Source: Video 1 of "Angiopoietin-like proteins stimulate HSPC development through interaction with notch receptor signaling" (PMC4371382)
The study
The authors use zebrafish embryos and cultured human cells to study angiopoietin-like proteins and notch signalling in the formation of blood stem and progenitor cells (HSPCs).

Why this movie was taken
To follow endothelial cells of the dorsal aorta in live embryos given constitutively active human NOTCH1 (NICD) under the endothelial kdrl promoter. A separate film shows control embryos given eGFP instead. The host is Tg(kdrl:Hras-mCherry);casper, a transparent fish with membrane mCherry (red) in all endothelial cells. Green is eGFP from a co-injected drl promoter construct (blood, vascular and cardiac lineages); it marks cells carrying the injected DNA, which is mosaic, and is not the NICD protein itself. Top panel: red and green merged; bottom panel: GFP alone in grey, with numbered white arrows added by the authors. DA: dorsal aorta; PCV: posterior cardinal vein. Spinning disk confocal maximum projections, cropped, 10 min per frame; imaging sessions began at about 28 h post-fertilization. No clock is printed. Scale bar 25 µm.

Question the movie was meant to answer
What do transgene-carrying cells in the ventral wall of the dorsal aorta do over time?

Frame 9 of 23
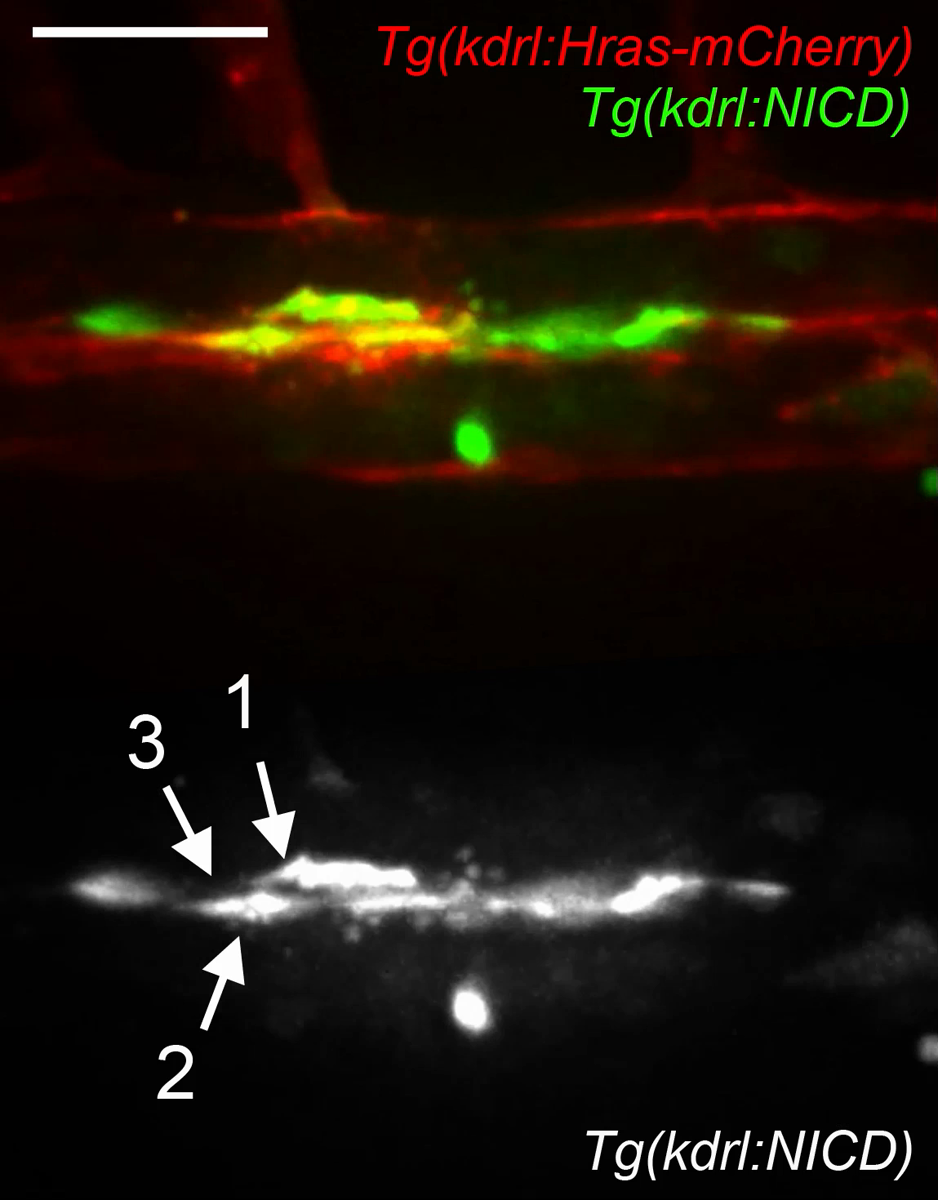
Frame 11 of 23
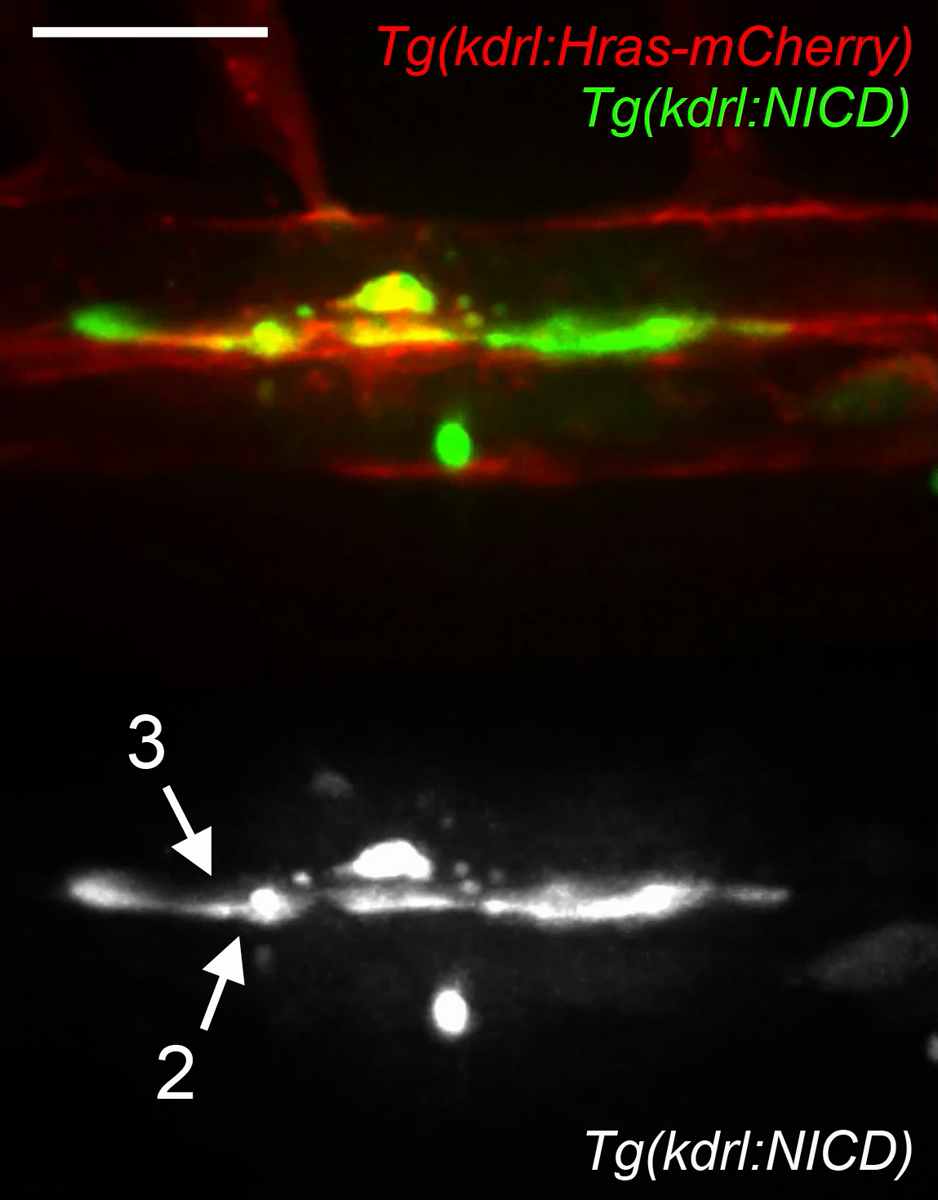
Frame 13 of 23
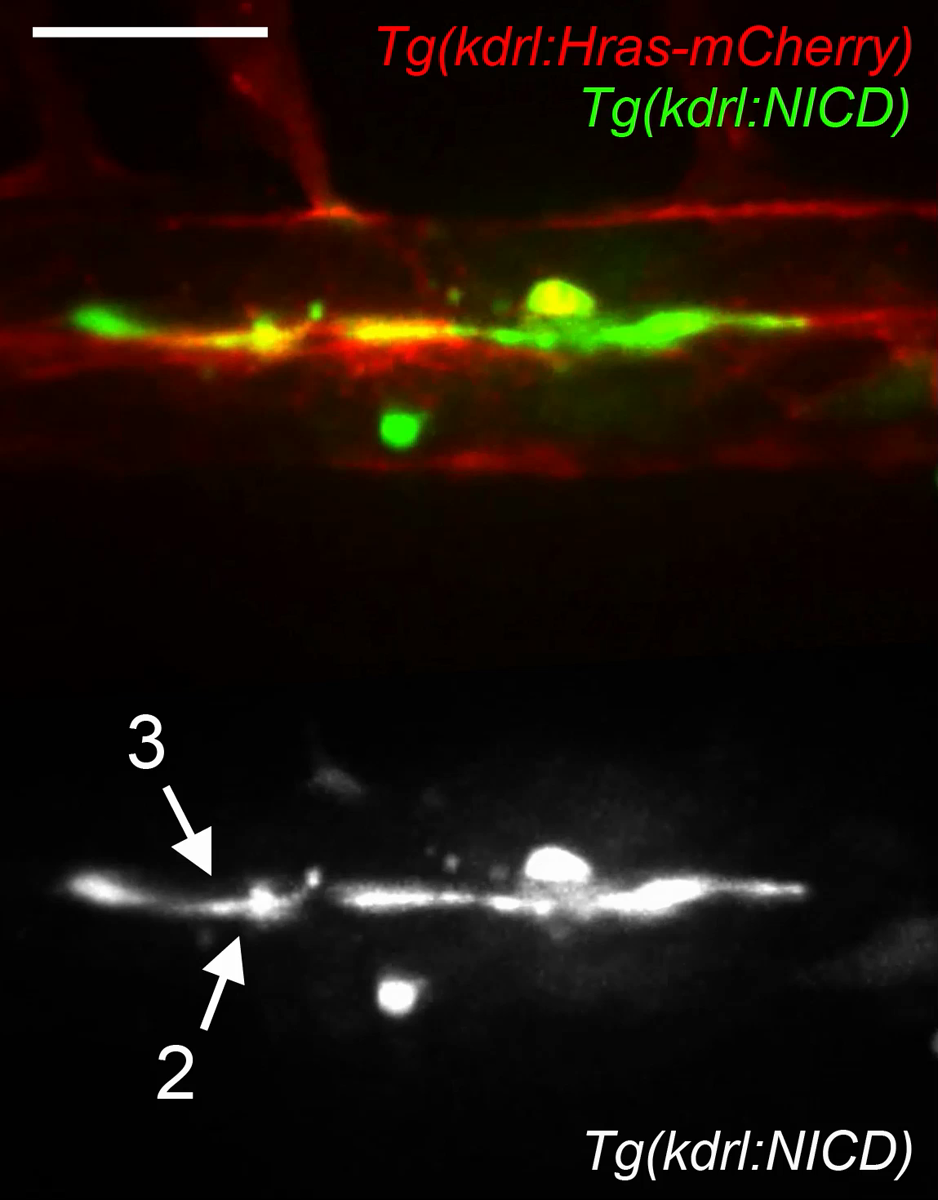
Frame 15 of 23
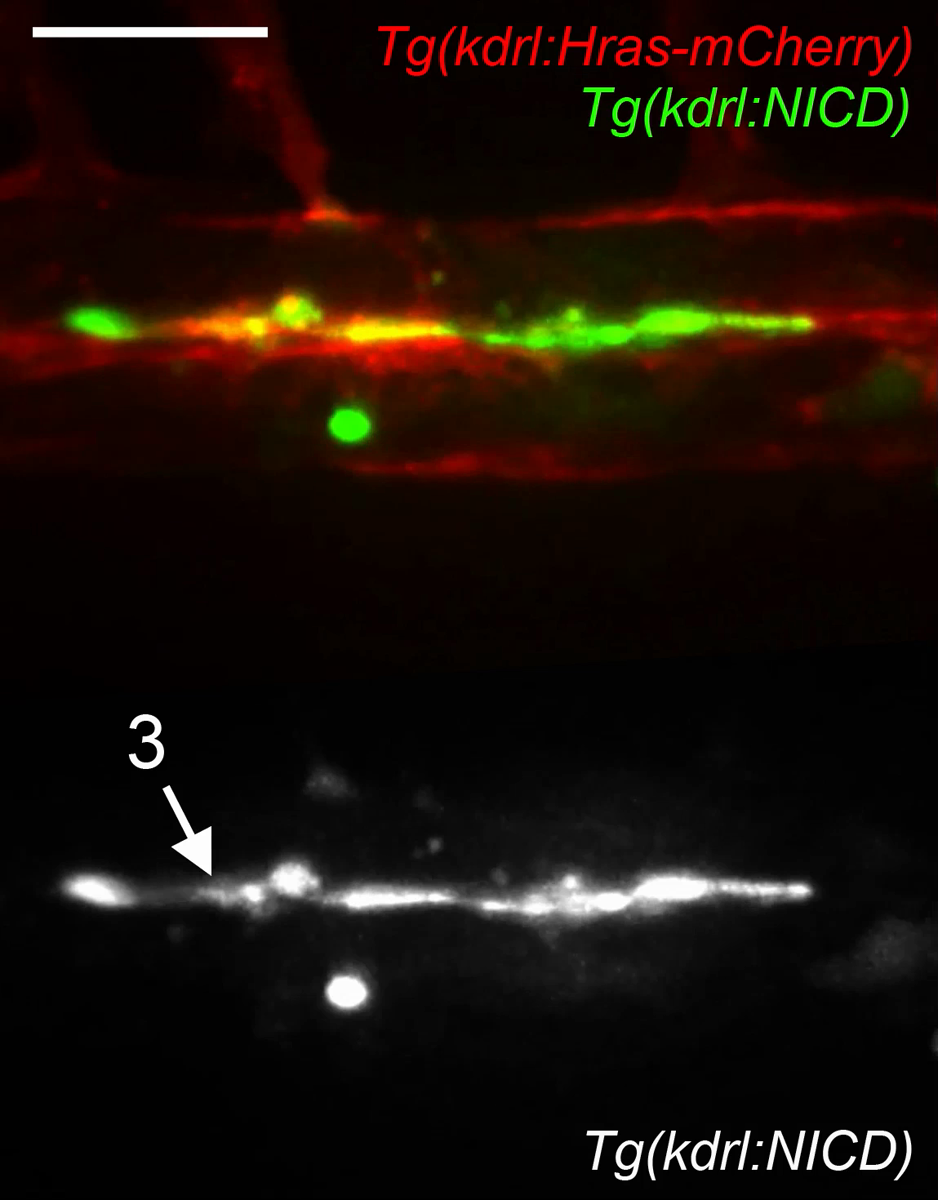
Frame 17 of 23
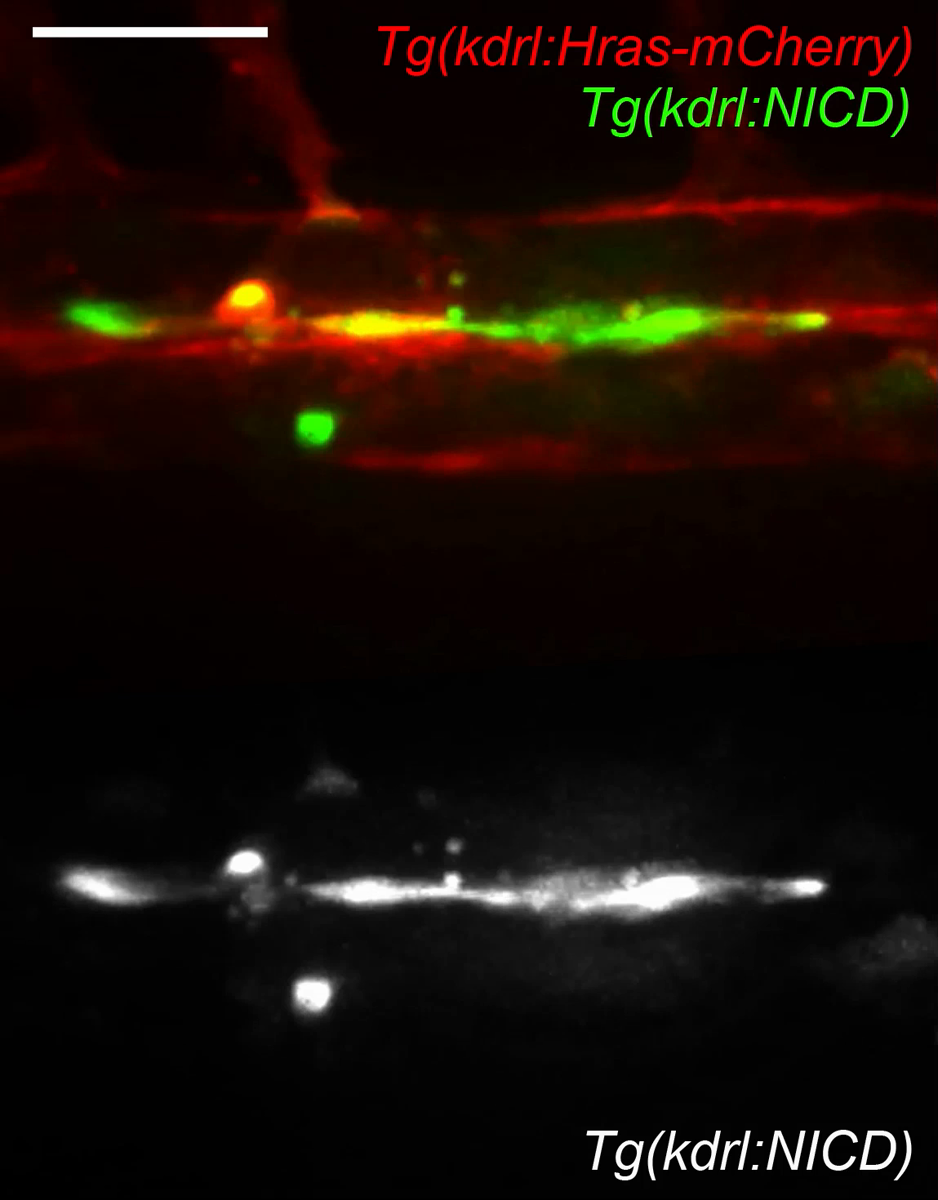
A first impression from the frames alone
Three touching cells leave the wall one after another while other GFP-positive cells stay. Seen: cell 1 contracts and lifts first, then cell 2 condenses and protrudes, then cell 3 rounds up. Each begins after its neighbour has changed, while the oval, strand-like and unnumbered GFP-positive cells stay spread. Inference: departure may spread through the group, for example by loss of a shared junction, a change in tension or a local signal from the leaving cell. The cells could instead share lineage or transgene dose. Sustained NICD alone does not explain the staggered timing.

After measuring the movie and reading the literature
Three cells leave an artery floor in turn
In one zebrafish embryo with forced Notch signalling, 3 of 3 numbered cells leave the floor of the main artery one after another within about 80 minutes, but which of the first two starts first cannot be resolved and a labelled neighbour that looks in contact stays, so the film does not show that one departure sets off the next.

The tests that would show spread between neighbours (many embryos, lineage, NICD level per cell, visible junctions) cannot be run on this material, so cause is untested.

Blood stem cells are born when flat endothelial cells of the aortic floor contract, round up and leave. In this one embryo, mosaic for active NOTCH, 3 of 3 numbered cells leave in order. Cell 1 is lifted at frame 8, shortens from 22 to 10 µm and is gone by frame 14. Cell 2 rises at frame 15 and is gone at frame 16. Cell 3 rounds at frame 16 and slides along the floor until frame 22. Drift is about 1 µm or less and no frames repeat.

The claim that each starts after its neighbour fails for one of two steps and is weak for the other. Cell 2's condensation rises at frame 8, in 9 of 9 settings, just when cell 1 is first seen lifted. Against a firm tie, cell 1's green layer shrinks unsteadily before frame 8, cell 2's widest settings creep up by frames 6-7, and a cruder thickness measure shows no clear step. I conclude only that the order is unresolved. Cells 2 and 3 look like one strand until just before exit. The one labelled strand that looks in contact with cell 1 never leaves; contact is seen only in projection.

Timing does not decide. Three random events fall within 80 minutes with P=0.30 over this 3.7-hour clip, 0.13 over 6 h, 0.049 over 10 h and 0.009 over 24 h, and the clip was chosen for its events. Buds per embryo in Figure 3C (12 NICD embryos, my reading) vary more than chance (variance/mean 1.9, p=0.03). Mosaic dose, lineage or spread could each give this. The control film has 0 of 2 numbered cells leaving, so it cannot test spread.

The source paper already shows these numbered cells leaving in this order, with times (Figure 3A). The nearest other paper I opened describes pairs of dividing EHT cells exiting sequentially (PMC11136496). I favour adjacent, possibly related cells in the same window at their own pace (60%, inferred). Extrusion or breakdown (20%) fits cell 2, which is mottled and leaves debris. Contact spread (15%) is possible but not shown.

A side lead: exit looks luminal, which Lancino and colleagues saw in 3 of 3 movies with circulation abrogated and never in controls. Projected stacks with 5-µm steps cannot settle it.

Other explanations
1. Departure spreads by contact (lost junction, tension or signal), about 15%. For: adjacency; cell 3 rounds in the frame after cell 2 rises; a gap opens beside cell 2 as cell 1 contracts; possible early shrinkage of cell 1. Against: cell 2 is condensed by the frame in which cell 1 lifts; 1 of 1 other labelled strand that looks in contact with cell 1 stays; 3 events in 1 embryo.
2. Extrusion or breakdown of NICD-stressed endothelium rather than blood-cell birth, about 20%, strongest for cell 2. For: green particles around frames 8-10; cell 2 is mottled and gone 10 min later, leaving debris; exit looks luminal. Against: cells 1 and 3 (2 of 3) are compact and intact; 10-min sampling cannot tell bursting from being carried off by flow.
3. "2" and "3" are parts of one cell, about 5%. For: one strand until frames 14-15. Against: after cell 2 is gone, cell 3 is a separate ball in frames 17-22.

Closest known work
- PMC4371382 (source, opened): same three cells, same order of leaving, Figure 3A. Nothing is left as new in the order itself; spread between neighbours is not claimed there and not shown here.
- PMC11136496 (Torcq 2024, opened, passages read): nearest other paper. Dividing EHT cells "appear as pairs of cells that exit the aortic wall sequentially". Same: adjacent cells exit in sequence. Differs: no NICD, older embryos (about 55 hpf), division seen.
- PMC6105311 (Lancino 2018, opened, passages read): EHT in uneven phases; apparent pushing by neighbours. With circulation abrogated, luminal exit in 3 of 3 movies, never in control; two released cells burst in 1 of 3. Same: luminal exit, possible bursting. Differs: no NICD there.
- PMC8085226 (opened, passages read): aortic mechanics; no neighbour-triggered exit in passages read.
- PMC10882055, PMC4634136, PMC4519987 (not opened, search results only): Notch strength in hemogenic endothelium.

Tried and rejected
- GFP thickness at cell 2 by fixed threshold: shows no step at frame 8 (3.6 to 4.6 µm, within the 3.6-4.4 scatter apart from frame 8) because of clipping and the overlapping green layer; replaced by a red-and-green ridge profile.
- Area of cell 1's green layer as an onset measure: falls unsteadily before frame 8 and rebounds, so it fixes no onset; reported as evidence against a firm "same frame" claim.
- Red:green ratio to separate leavers from stayers: overlapping in projection; rejected.
- GFP brightness as NICD dose: clipped, and GFP is not NICD; rejected.
- Automatic track of cell 3 in frames 15-17 locked on the strand; only 18-22 used.
- Control counts in a check used 15 embryos; the enlarged plot shows 14; not used.

